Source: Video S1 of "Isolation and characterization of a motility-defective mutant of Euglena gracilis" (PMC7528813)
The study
The authors irradiate Euglena gracilis, a green photosynthetic single-celled alga that normally swims with a flagellum, with Fe ions, screen the survivors for altered swimming, and establish a clonal mutant strain called M3-ZFeL. They compare it with the wild-type Z strain in cell shape, growth, movement, sedimentation and stored products, with industrial culture in mind.

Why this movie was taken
It is a supplementary long-term observation of individual mutant cells under the microscope, to follow their basic physiology. Only the mutant strain is shown; there is no wild-type panel. It is a single field in colour transmitted light, with no fluorescent marker described; the green is the cells' own colour. Images were taken at 1 min intervals for 4 h (241 frames). No clock is printed in the frames. Scale bar 50 µm. The culture medium, temperature and lighting used for this movie are not stated.

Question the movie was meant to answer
What do individual cells of this strain do over several hours, in position, shape and number?

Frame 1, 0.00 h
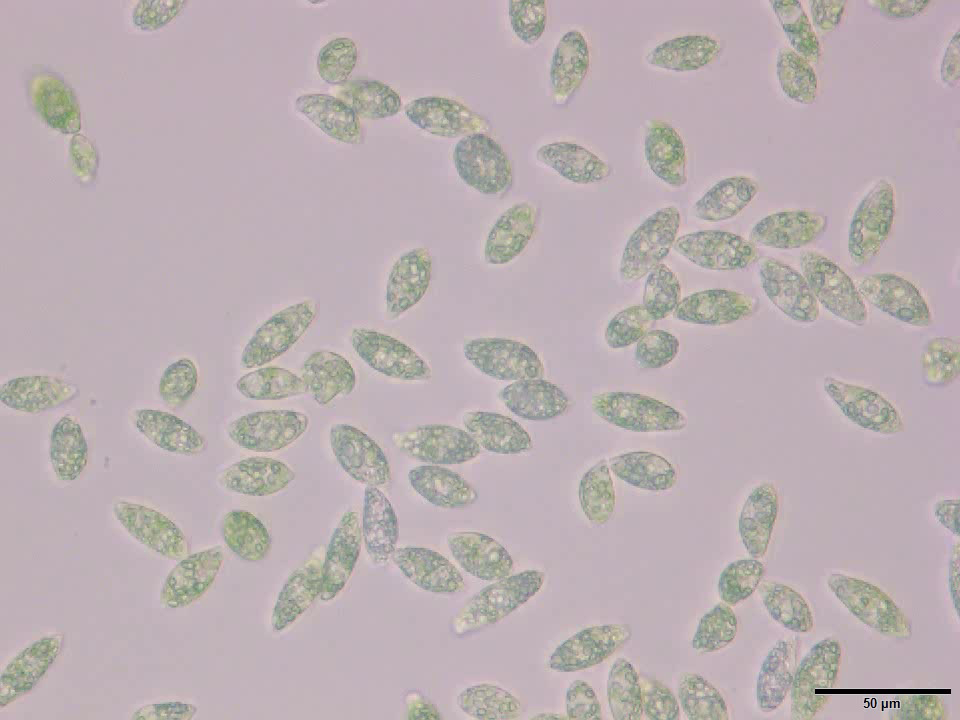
These are single cells of *Euglena gracilis*, each enclosed by a pellicle: interlocking protein strips under the plasma membrane, backed by microtubules. The strips can slide, so a cell may hold a spindle, round up or squirm (metaboly). Normally a flagellum emerging from the anterior reservoir pulls the cell through the water, steered by a light-sensing system at its base. Chloroplasts fix carbon, and surplus is stored as paramylon, a β-1,3-glucan, in granules. Cells divide by splitting lengthwise from the anterior end.

The movie asks whether M3-ZFeL cells, selected for altered swimming, travel, change shape or multiply over four hours.

At the start, most cells hold a relaxed spindle about 25–35 µm long, so the pellicle is extended rather than contracted; a few are short and oval, perhaps rounded up, recently divided or seen end-on. Chlorophyll tints nearly all of them, more strongly in a few, and the bright, refractile bodies packing the cytoplasm are probably largely paramylon, which would indicate well-stocked cells. Many lie in one focal plane, as expected if they have settled. Some touch in pairs or small clusters, but contact alone cannot distinguish sisters from neighbours. No flagella are resolved, and one frame cannot show whether cells are swimming.

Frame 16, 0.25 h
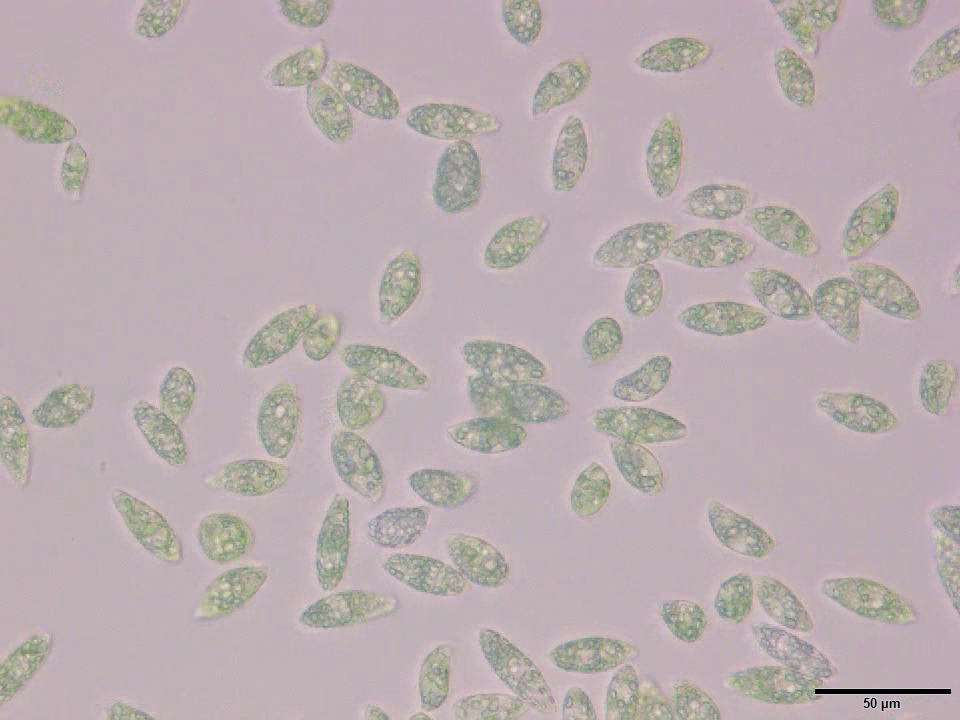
These cells are alive and active but are not swimming. After 15 minutes most are still within about a body length of where they began, each turning or shifting in its own direction, so bulk flow cannot explain the motion. Wild-type *Euglena* typically swims at tens of micrometres per second or more (about 160 µm/s in one confined-cell study [PMC8537169]) and would leave this field in seconds.

The pellicle is clearly working. A strongly green oval cell in the lower-left group lengthens, becomes pointed, then rounds up, and its pale neighbour shortens from a spindle to an oval. This is metaboly, with pellicle strips probably sliding over one another, so at least some short cells are contracted rather than newly divided. An angular cell in the cluster above also keeps changing outline, but it returns repeatedly to a lobed, notched form, so metaboly and an early cleavage furrow are both possible there.

One cell shifts about a body length and wedges against a neighbouring pair, ending up partly overlapping one of them. Squirming or a weakly beating flagellum could drive such steps; without visible flagella, neither can be excluded. No division is completed.

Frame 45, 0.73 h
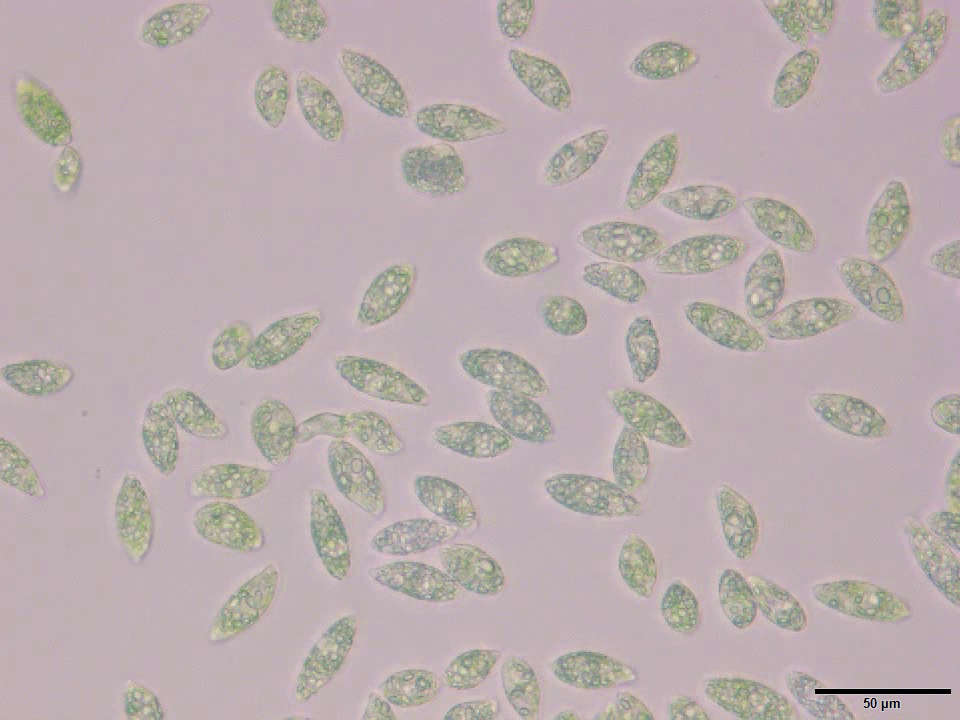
A small cell among the spindles left of centre is probably dividing lengthwise. Its angular outline opens a cleft at one end by 0.40 h, and over the next 15 minutes it bends and pushes out a pale process. By 0.67–0.70 h it has opened into two lobes in a V, and by 0.73 h these lie end to end, one slender and pale, the other filled with chloroplasts and granules. *Euglena* cleaves lengthwise starting at the reservoir [PMC10455851], so a V that opens until the lobes join only at their far ends fits late cytokinesis. Extreme metaboly, drawing out a pale neck, is the alternative until two free bodies are seen.

Other pellicles are active without dividing: the rounded green cell in the lower-left group lengthens to an oval again, so its rounding was reversible.

Travel is slow and uneven. The cell that wedged into the central pile slips out at 0.27 h, lengthens into a spindle and settles beside a pair roughly 45 µm away by 0.33 h, far below normal swimming speed. The touching trio near the top separates, so those contacts were not permanent.

One broad, dense cell beneath a spindle stays rounded, perhaps before division, but no cleavage furrow is clear.

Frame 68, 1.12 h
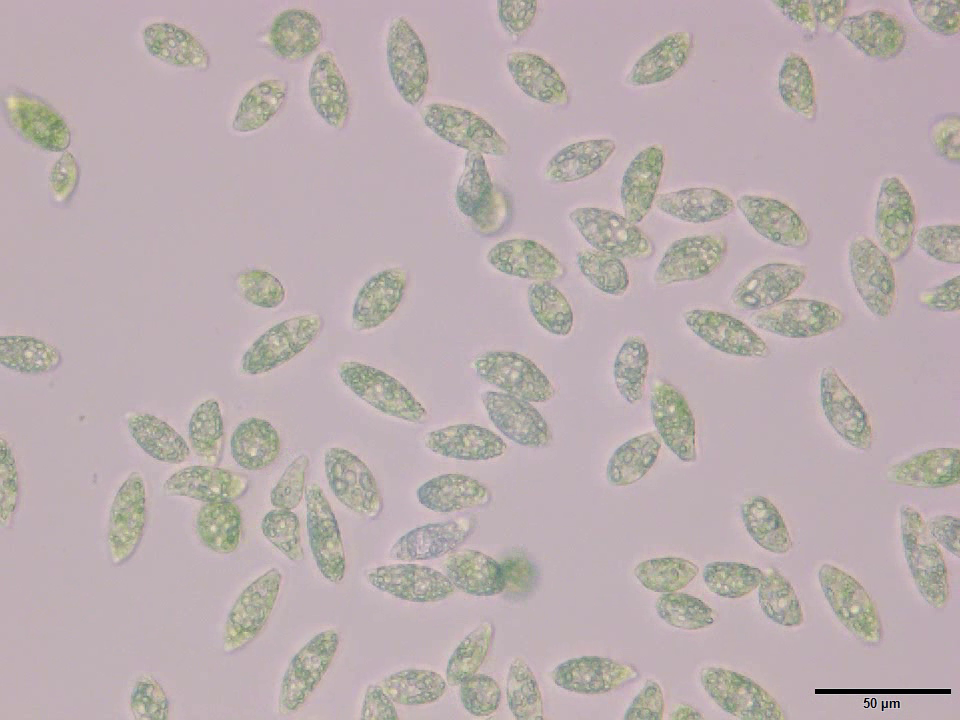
The pellicle now drives both shape change and slow travel. The large spindle right of centre, the cell that left the central pile earlier, contracts within about a minute at 0.80 h, extends briefly, rounds again and shifts roughly 40 µm to the lower central group by 0.93 h. It lengthens, contracts and finally blurs, probably because it lifted out of the focal plane. A few micrometres per minute fits squirming far better than normal flagellar swimming, though a weak flagellum could still contribute.

The broad, dense cell is probably dividing. It bends into a horseshoe by 1.00–1.02 h and opens into a wide V by 1.08 h, with two slim arms of similar length; by 1.12 h one arm has tilted out of focus across the other. Lengthwise cleavage explains two matched arms better than metaboly, but two daughters are not yet separate.

The small cell left of centre has almost certainly divided. From 0.75 h it is two bodies, roughly 16–20 µm long, turning about a shared end. By 0.98–1.12 h they shift and change shape independently, but mostly touch, so a last link may remain. Most neighbours remain nearly in place.

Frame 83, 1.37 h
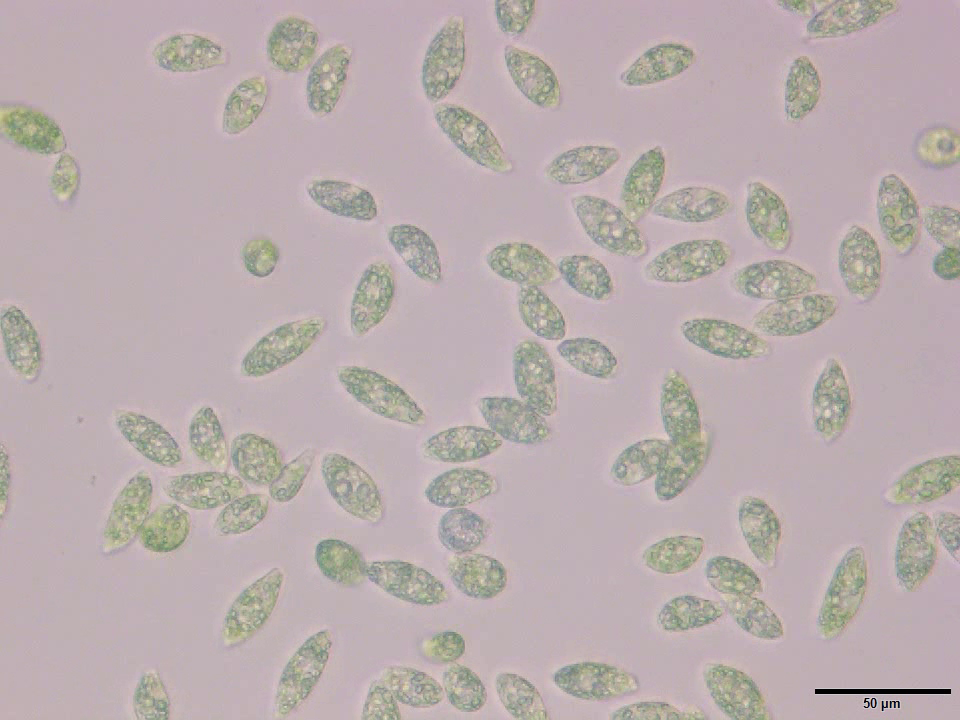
The broad, dense cell in the upper centre has almost certainly divided. Its arms resolve into two bodies by 1.17–1.20 h and swing around a shared end. A fine thread still spans their tips at 1.33–1.35 h; by 1.37 h it is no longer visible and the daughters lie apart as two spindles, each about 25 µm long. Daughters joined at one end fit *Euglena*'s anterior-to-posterior furrow, and their twisting may have helped break the last bridge. The two smaller daughters left of centre move as separate bodies but stay close, their pale tips pointing away from each other, as expected if their posterior ends are still joined or have just parted.

Elsewhere, pellicles contract quickly: a spindle beside that pair rounds up between 1.23 and 1.28 h, and the pale spindle in the lower central group rounds within about 2 minutes.

The roaming cell probably regained focus, lengthened and joined the pair right of centre, making uneven steps of roughly 10–40 µm over 2–3 minutes. This is still far slower than normal swimming.

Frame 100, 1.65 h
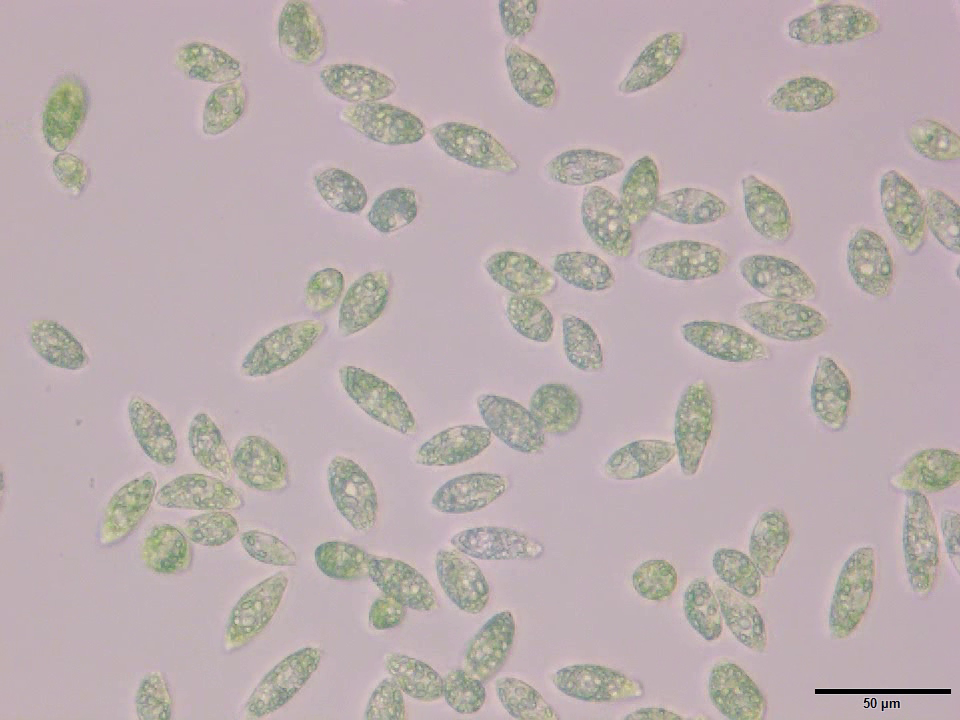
The roaming cell makes its longest trip yet, which looks more like crawling than swimming. It leaves the pair right of centre and covers roughly 85 µm net toward the lower central group, fastest (about 11–15 µm per minute) until 1.55 h, then nearly stops. In the middle of the trip its pale tip points forward. This is probably the anterior end, where the reservoir leaves a chloroplast-poor zone. Directed travel means it is not simply drifting, but squirming and a weak flagellum both remain possible.

Pellicle contraction is quick and reversible. A large spindle near the top swings beside its neighbour, becomes a ball by 1.55 h and is elongated again by 1.60 h. One spindle in the central pile rounds up between 1.55 and 1.60 h and stays round, while the pale rounded cell below extends by 1.47 h. So a round outline alone does not predict division.

The two dark daughters left of the upper centre shorten and turn separately, as expected after complete cleavage. The two smaller daughters below them swing around each other but keep their inner ends together. No new division is clear.

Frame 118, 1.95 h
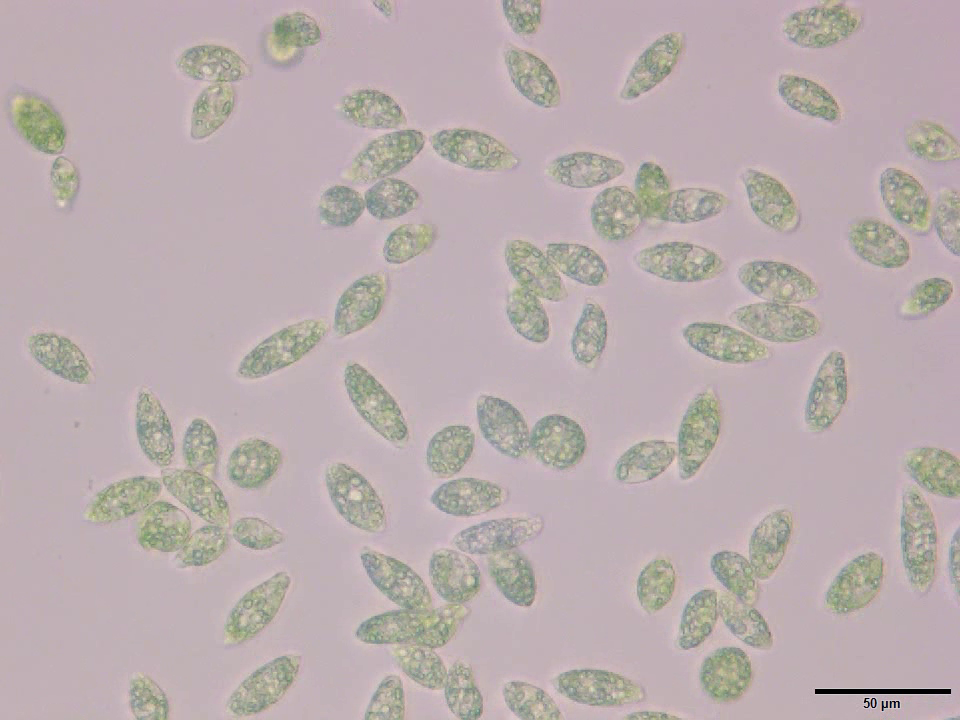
The large cell near the top is probably cleaving. A notch opens in it at 1.80–1.85 h and deepens into a V-shaped cleft that nearly reaches the far end by 1.92–1.93 h, leaving two lobes joined at their base; at 1.95 h one lobe lifts out of focus. The earlier horseshoe preceded a division, and a cleft that keeps deepening for several minutes fits cytokinesis better than metaboly, although two daughters are not yet free.

Other cells alternate between short crawls and pauses. A large cell in the lower central group, the earlier roamer, lengthens and covers about 35–40 µm between 1.77 and 1.85 h, then shortens and stalls against the pale spindle. The small green cell left of centre extends, squeezes past its neighbour's tip, and ends about 35 µm away with its pale end leading. That the pale end leads again fits anterior-first travel, but the propulsion is still unseen.

Contraction and extension run independently in each cell. The round centre cell becomes oval by 1.70 h and rounds again by 1.90 h. A nearby spindle shortens after 1.90 h, while a large oval cell near the lower right becomes a ball, so these are unlikely to reflect one shared stimulus.

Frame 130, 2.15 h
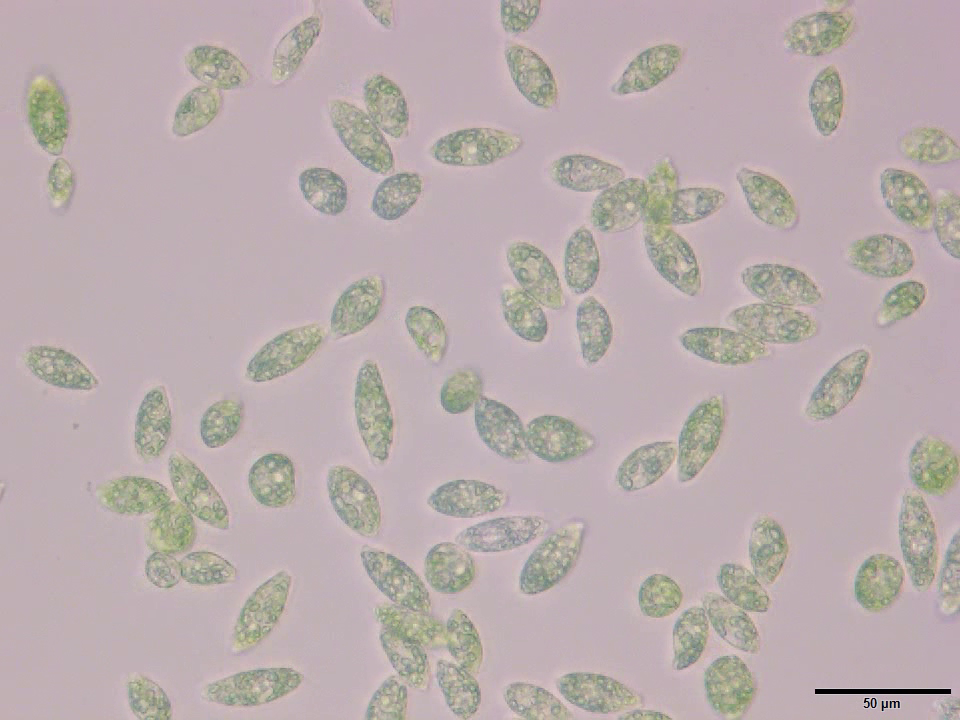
The large cell near the top has almost certainly divided. It arches into a horseshoe at 1.98 h, opens into a V at 2.00 h, and by 2.07–2.08 h is two spindle bodies, each about 25 µm long, joined end to end. At 2.12–2.13 h one body remains in view, and a thin, stretched strand runs from its tip to the end of its sister at the field's edge, as expected for the last posterior bridge of lengthwise cleavage. At 2.15 h the spindle in view, about 25–28 µm long, still points that tip toward the edge, so whether the bridge has broken is not shown.

Elsewhere the pellicle cycles quickly. A spindle right of centre is a ball at 2.02 h, extended at 2.05 h, a ball again at 2.12 h and extended by 2.15 h, ending tilted from its original direction. Such contraction probably lets a cell reorient without travelling, and these short-lived balls are evidently not division stages.

The small green cell loops among its neighbours, moving up to about 20 µm in two minutes and doubling back, so its crawling has no steady heading.

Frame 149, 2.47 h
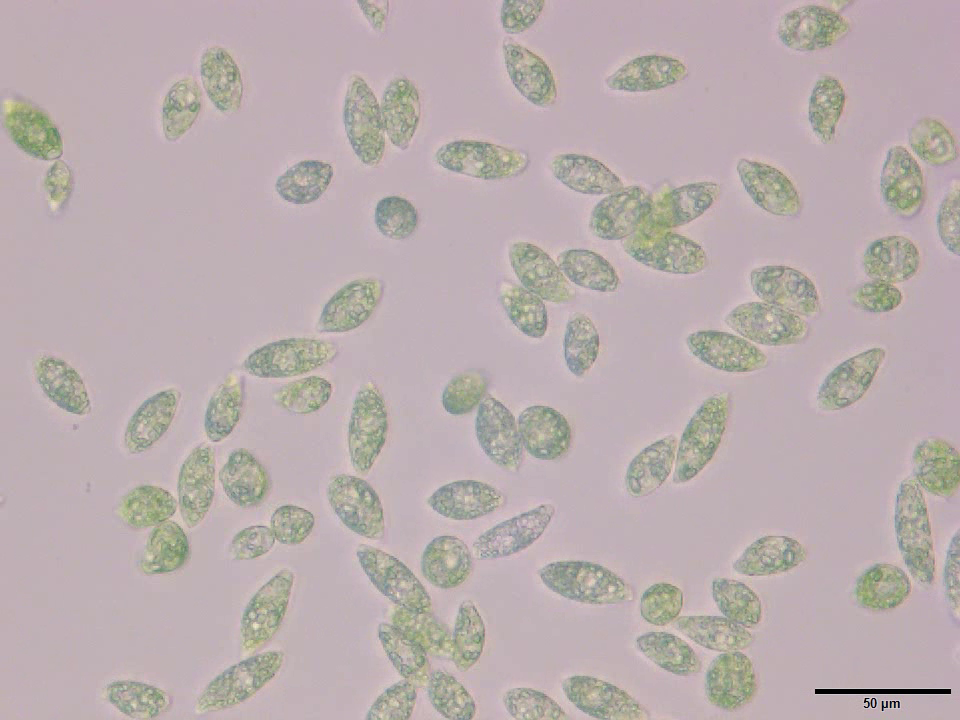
The cells keep crawling and contracting, and no new division starts. The small green cell is the main traveller. It moves about 38 µm in 4 minutes, backs up after touching its neighbours, then squeezes below a spindle, ending about 50 µm from its start. It narrows and rounds as it passes, so a flexible pellicle probably helps it through gaps, though what propels it is still unseen.

In the lower-left group, two small cells shift about 35 µm while repeatedly changing their arrangement and staying close or touching. They trace back continuously to the small cell that split before 0.8 h, so they are almost certainly its daughters. Their pale tips tend to point outward while their inner ends meet, as if still held posterior to posterior, but no bridge is resolved.

Rounding lasts very different times. One short cell nearby lengthens by 2.25 h, is a ball at 2.37 h and a spindle again by 2.42 h. The right-hand spindle of the central trio rounds by 2.20 h and stays round, without a furrow, so this could be sustained contraction or preparation for division.

The daughter near the top swings along the field's edge and slips out by about 2.25 h with one tip still toward that edge, so its final separation is not seen.

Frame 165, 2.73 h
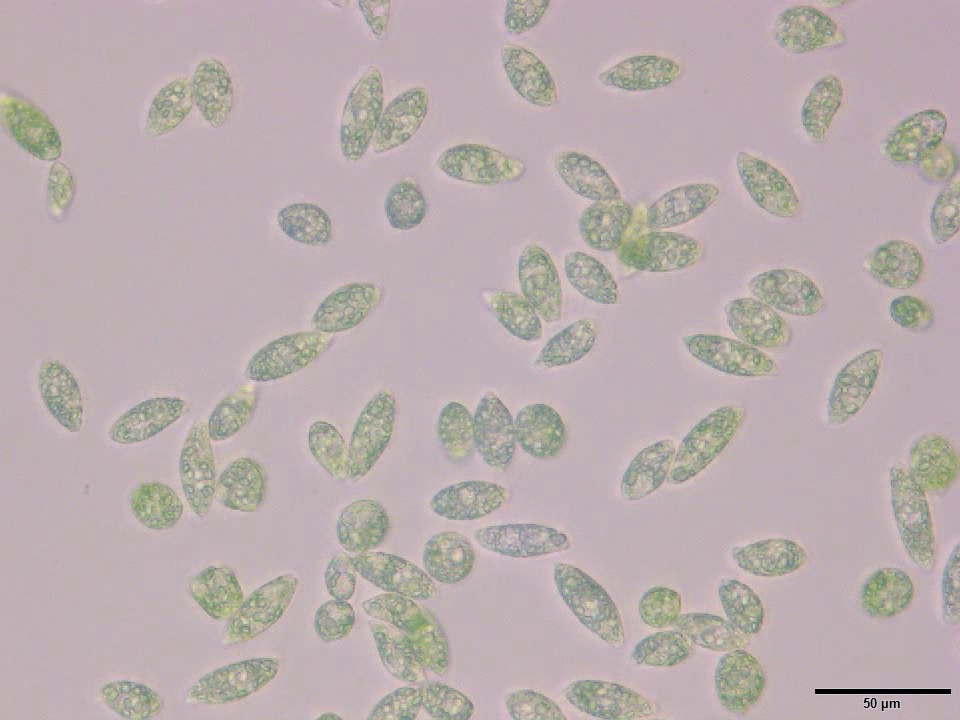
The cells still crawl and squirm without completing a visible division. The two small sisters of the lower-left group travel about 30–35 µm to the lower central group in 16 minutes, turning around each other but rarely losing contact. Moving as a unit, with their pale tips often outward and their other ends together, fits daughters still joined at the posterior more than an hour and a half after they became two bodies. No bridge is resolved, and simple stickiness could do the same.

The spindle they brush past becomes a blunt oval, then a ball by 2.73 h. Contact might have prompted this, but many cells round up untouched. The right-hand ball of the central trio shows no furrow after more than 30 minutes, so sustained contraction remains as likely as preparation for division.

In the lower central pile, a lengthwise line at 2.65 h resembles cleavage, but a neighbouring spindle had just slid against the green cell, so overlap explains it better.

A green cell at lower left changes from angular to rounded to half-moon, returns to its neighbour, then moves about 25 µm away within 5 minutes.

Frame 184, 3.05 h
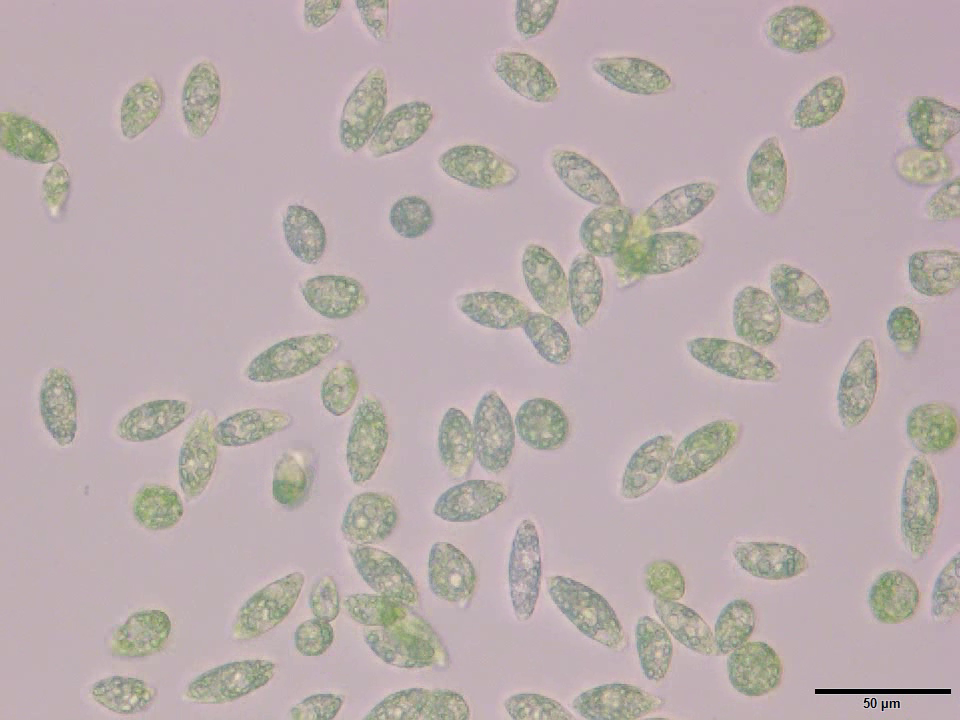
The rounded cell in the lower-left group is now the best candidate for division. It grows lobed by 2.83 h, elongates and bends beside a smaller cell, becomes a horseshoe at 2.95 h and folds into two lobes by 3.00 h. The earlier dividers followed a similar sequence, but at 3.05 h this cell is partly out of focus, with pale and chloroplast-rich zones, and two free daughters cannot be seen. Extreme metaboly remains possible.

The small green cell beside it leaves its spindle neighbour and loops roughly 80 µm to end only about 20–25 µm away, so its crawling still lacks a steady heading. The paired small sisters turn but stay in contact, still consistent with a persisting link.

The pale spindle in the lower central group contracts for about a minute at 2.77 h and re-extends almost along its old axis. Only afterwards, fully extended, does it swing through nearly a right angle, so reorientation does not require rounding. Its recently rounded neighbour becomes oval again, whereas the central trio's ball persists about 50 minutes without a furrow.

